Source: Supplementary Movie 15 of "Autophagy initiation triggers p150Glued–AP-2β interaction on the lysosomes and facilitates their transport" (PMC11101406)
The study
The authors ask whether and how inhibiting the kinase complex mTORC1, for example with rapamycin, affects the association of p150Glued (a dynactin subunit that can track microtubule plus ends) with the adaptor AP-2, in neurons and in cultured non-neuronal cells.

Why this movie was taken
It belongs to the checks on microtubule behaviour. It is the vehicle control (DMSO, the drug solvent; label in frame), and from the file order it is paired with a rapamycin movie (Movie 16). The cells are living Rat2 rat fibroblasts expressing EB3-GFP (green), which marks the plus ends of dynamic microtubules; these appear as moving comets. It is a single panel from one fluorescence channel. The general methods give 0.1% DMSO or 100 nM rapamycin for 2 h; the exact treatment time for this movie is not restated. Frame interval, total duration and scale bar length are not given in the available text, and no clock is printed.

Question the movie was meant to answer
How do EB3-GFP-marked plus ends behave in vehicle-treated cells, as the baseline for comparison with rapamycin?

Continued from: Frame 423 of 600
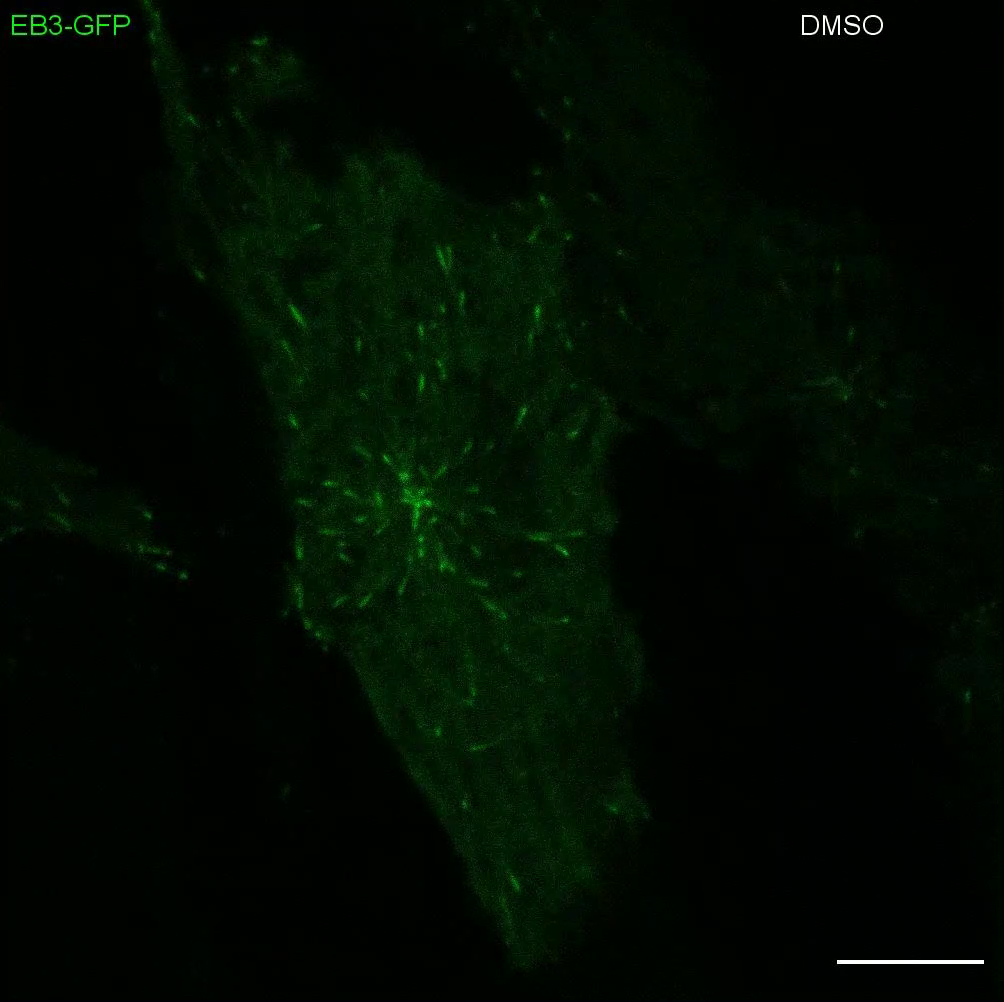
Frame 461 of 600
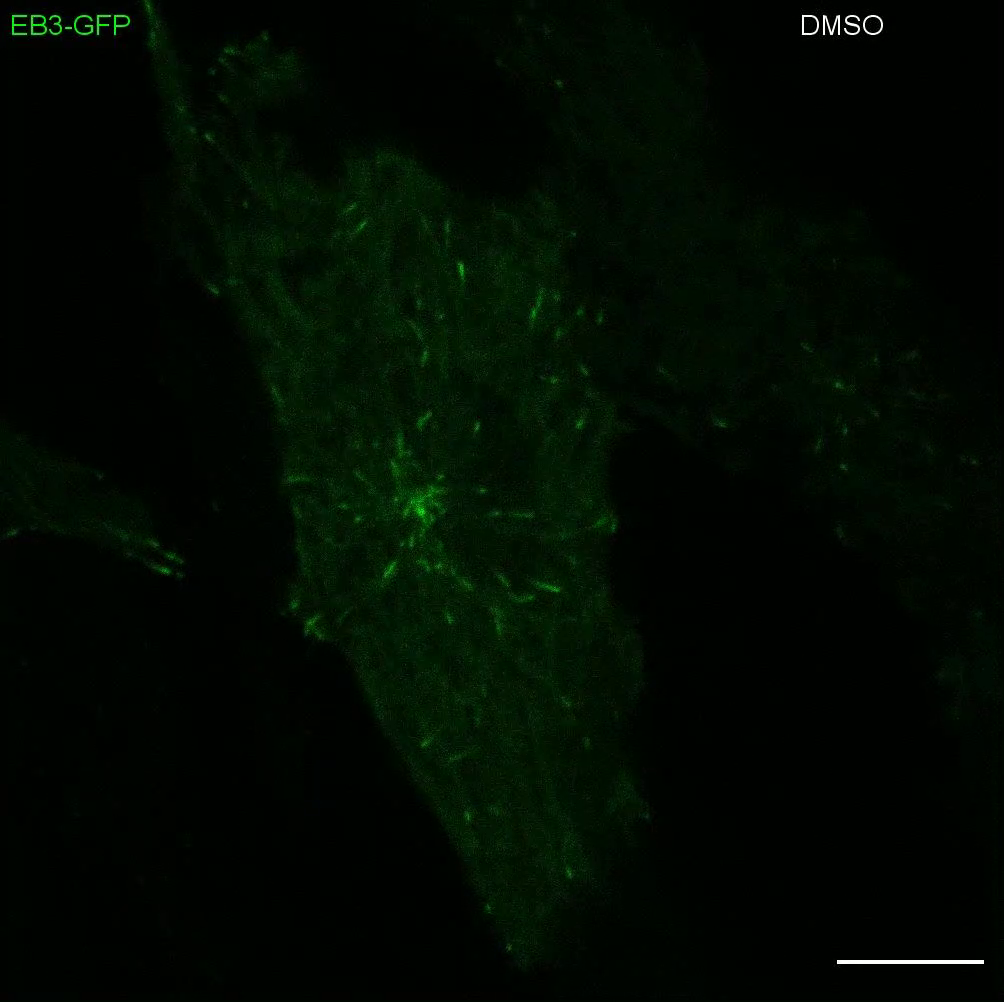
The centrosome's output toward the nearer margin runs its course and shifts toward the opposite flank and below the hub. The crowded fan on the nearer side thins to a few ends. EB3-GFP stays concentrated at the hub, so nucleation or regrowth there continues. One end creeps out to the nearer margin, and others cross the comet-poor region, with EB3 appearing at the opposite border, so whatever dims the haze there does not stop microtubules spanning the cell.

Above the hub, the close pair fades as it nears the upper margin. An end behind it brightens and lengthens, advances only slowly, then dims, probably as its growth slows. On the upper nearer flank, a long comet also dims before reaching the edge.

Along the nearer margin, separate spots give way to a forked cluster a little nearer the tapering end, consistent with continued arrivals. The tapering end remains sparse, with small spots along its nearer edge and one comet across from them. The brighter neighbour's focus disperses into scattered outward comets.

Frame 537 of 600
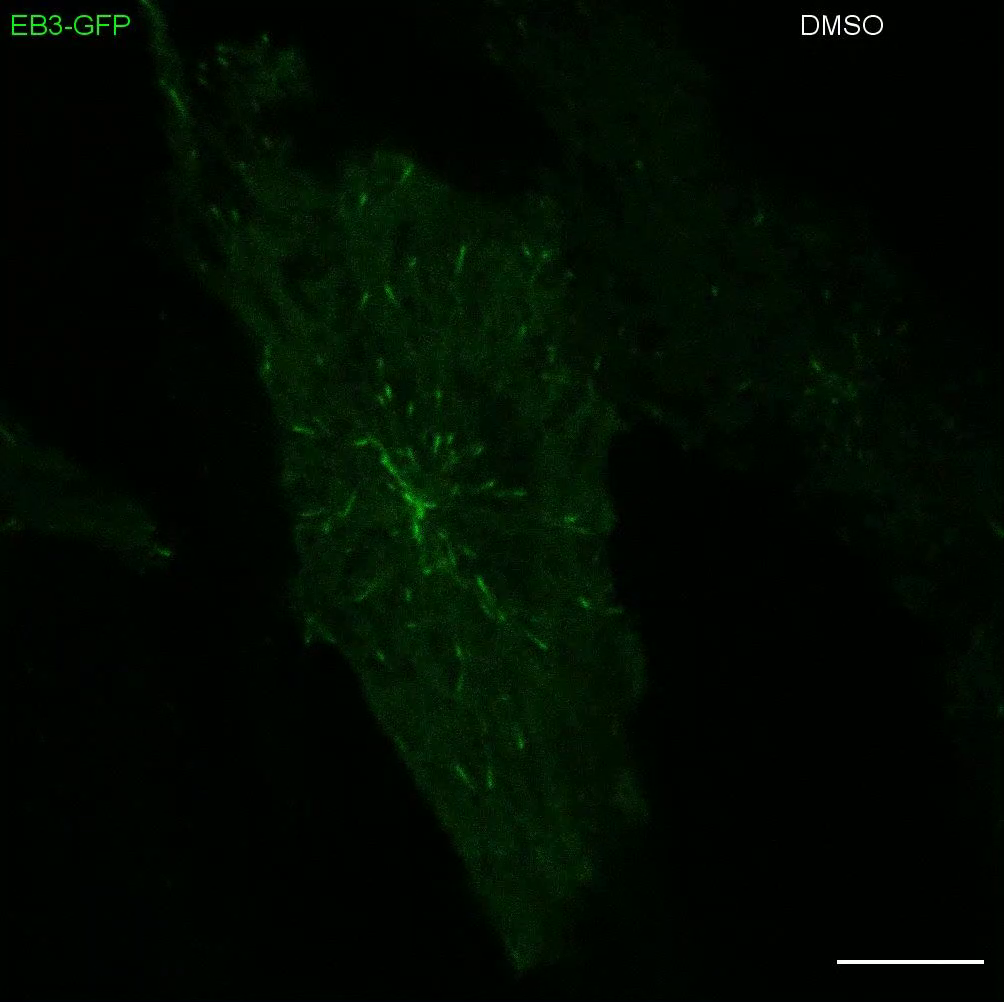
The centrosome moves from an all-round burst to sending ends along a few shared tracks. Short EB3-GFP comets first leave the hub in every direction, and those above it spread outward as a loose fan. Then signal on the upper nearer side lines up into a long streak that starts at the hub and bends toward the nearer margin at its far end. The earlier streaks that split into separate comets suggest this is also several ends on one path, probably following a curved microtubule or bundle. Below the hub, comets string out diagonally toward the lower opposite flank.

Fresh short comets still form an arc above the hub, so nucleation or regrowth continues alongside this elongation. Ends reach the upper margin, but the tapering tip empties even as others advance well behind it.

Cortical EB3 wanes at the nearer-margin corner, leaving a small fork, and at the opposite border, probably because fewer ends arrive. The brighter neighbour's star forms again, then dims.

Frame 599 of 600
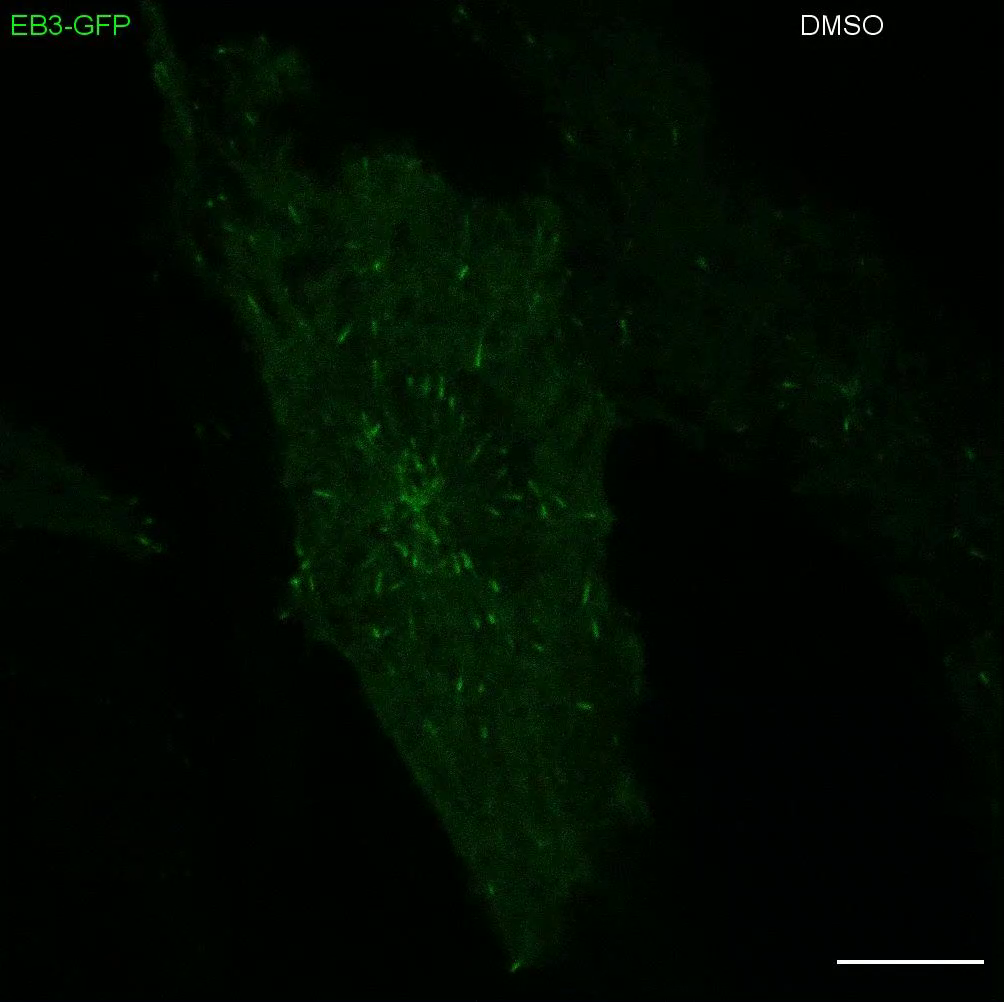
The centrosome shifts back from shared tracks to a broad radial array, so growth is still being renewed as the movie ends. The long streak on the upper nearer side breaks into separate EB3-GFP comets that move outward, which supports several ends sharing a path. Short comets then crowd the hub, with a half-ring below and a new fan above, as expected from renewed nucleation or regrowth. The ends now advance more slowly, though: their median speed is roughly a quarter below that at the start. Shorter comets fit this, since EB3 marks less lattice when growth is slower.

More ends cross toward the opposite flank and others lie along its border, while the haze beside the hub stays dimmer, still fitting microtubules passing above or below a nucleus. Above the aster, one long comet has its brighter end toward the hub and creeps that way, so it is probably growing inward on a bent microtubule.

The nearer margin regains a cluster of EB3 spots, and a comet appears at the extreme tapering tip, so both sites had only temporarily lost growing ends. The vehicle baseline is therefore sustained but fluctuating and gradually slowing growth; rapamycin's effect must be judged against that drift.

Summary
This Rat2 fibroblast maintains a radial microtubule array by continually renewing growing ends. EB3-GFP binds recently added tubulin, so each comet reports a plus end that is polymerising. From frame 1, comets surround one hub, almost certainly the centrosome. By frame 7 they advance outward, and by frame 25 new ones appear beside the hub, from nucleation or regrowth of shortened microtubules. Growth is mostly but not wholly radial: a few ends grow sideways or back toward the hub (frames 7–25, 599).

Output shifts in direction. Sets of ends disperse outward (frames 59–67), favour the long axis (177), line up along shared tracks (327, 537) and return to a broad array (599). Individual ends speed up, slow or lose EB3, probably by pausing or catastrophe, though some may leave focus. Overall, growth slows by roughly a quarter.

The periphery varies too. Ends follow the nearer flank, EB3 lingers at several sites along it (67, 151, 327, 461, 599), and the tapering tip empties (83, 347–423) and regains comets (327, 599). Beside the hub, a dim oval that is probably the nucleus is crossed by few ends early and more from about frame 283. The cell outline stays nearly constant, so this turnover occurs without obvious cell migration.

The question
The movie answers this partly. In vehicle, EB3-GFP marks many plus ends growing outward from a centrosome-like hub: of tracked comet segments in the central cell, about 77% head outward and 4% inward. Some bend along the edge, and many lose EB3 inside the cell or near its border. Growth continues to the end.

Speed is only relative: a typical end would cover the scale-bar length in roughly 200 frames. Absolute speed, comet lifetime in seconds and catastrophe frequency are unavailable, because the frame interval and scale length are missing and EB3 disappears when an end either pauses or shrinks. In the paired rapamycin movie, scored the same way, ends start at a similar speed (median 0.79 pixels per frame in both) and slow similarly (to 0.61, against 0.57 here). That gives no sign of a large effect on growth, but one cell each cannot test it. p150Glued and AP-2 are not imaged.

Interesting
First, growing ends seem to leave the hub in bursts, and the brighter neighbour's star repeatedly forms and disperses. Yet counted departures from the main hub are no more clustered than random timing predicts, whereas simulated bursts stand out clearly. Chance is therefore enough to explain them; crowding at the hub hides many starts, so confidence is moderate. A centrosome marker with focus-locked stacks would settle it.

Second, EB3 lingers at several neighbouring sites along one stretch of the nearer margin, spread over roughly two-thirds of the scale-bar length, rather than at one fixed corner. In other cells, complexes containing CLASPs and LL5β capture microtubules near focal adhesions [PMC4995097], so a row of adhesions could explain it, but nothing here labels them. Imaging EB3 with paxillin and CLASP or LL5β, then depleting the capture proteins, would test this.

Third, growth slows and comets shorten from start to end, here and in the rapamycin movie. Bleaching alone should not slow comets, and comet length follows growth speed in other cells [PMC8606533], so I am fairly confident growth itself slows. Light stress or cooling during imaging could cause it. Repeating at lower light dose would separate these, and drug comparisons should use the same part of each recording.

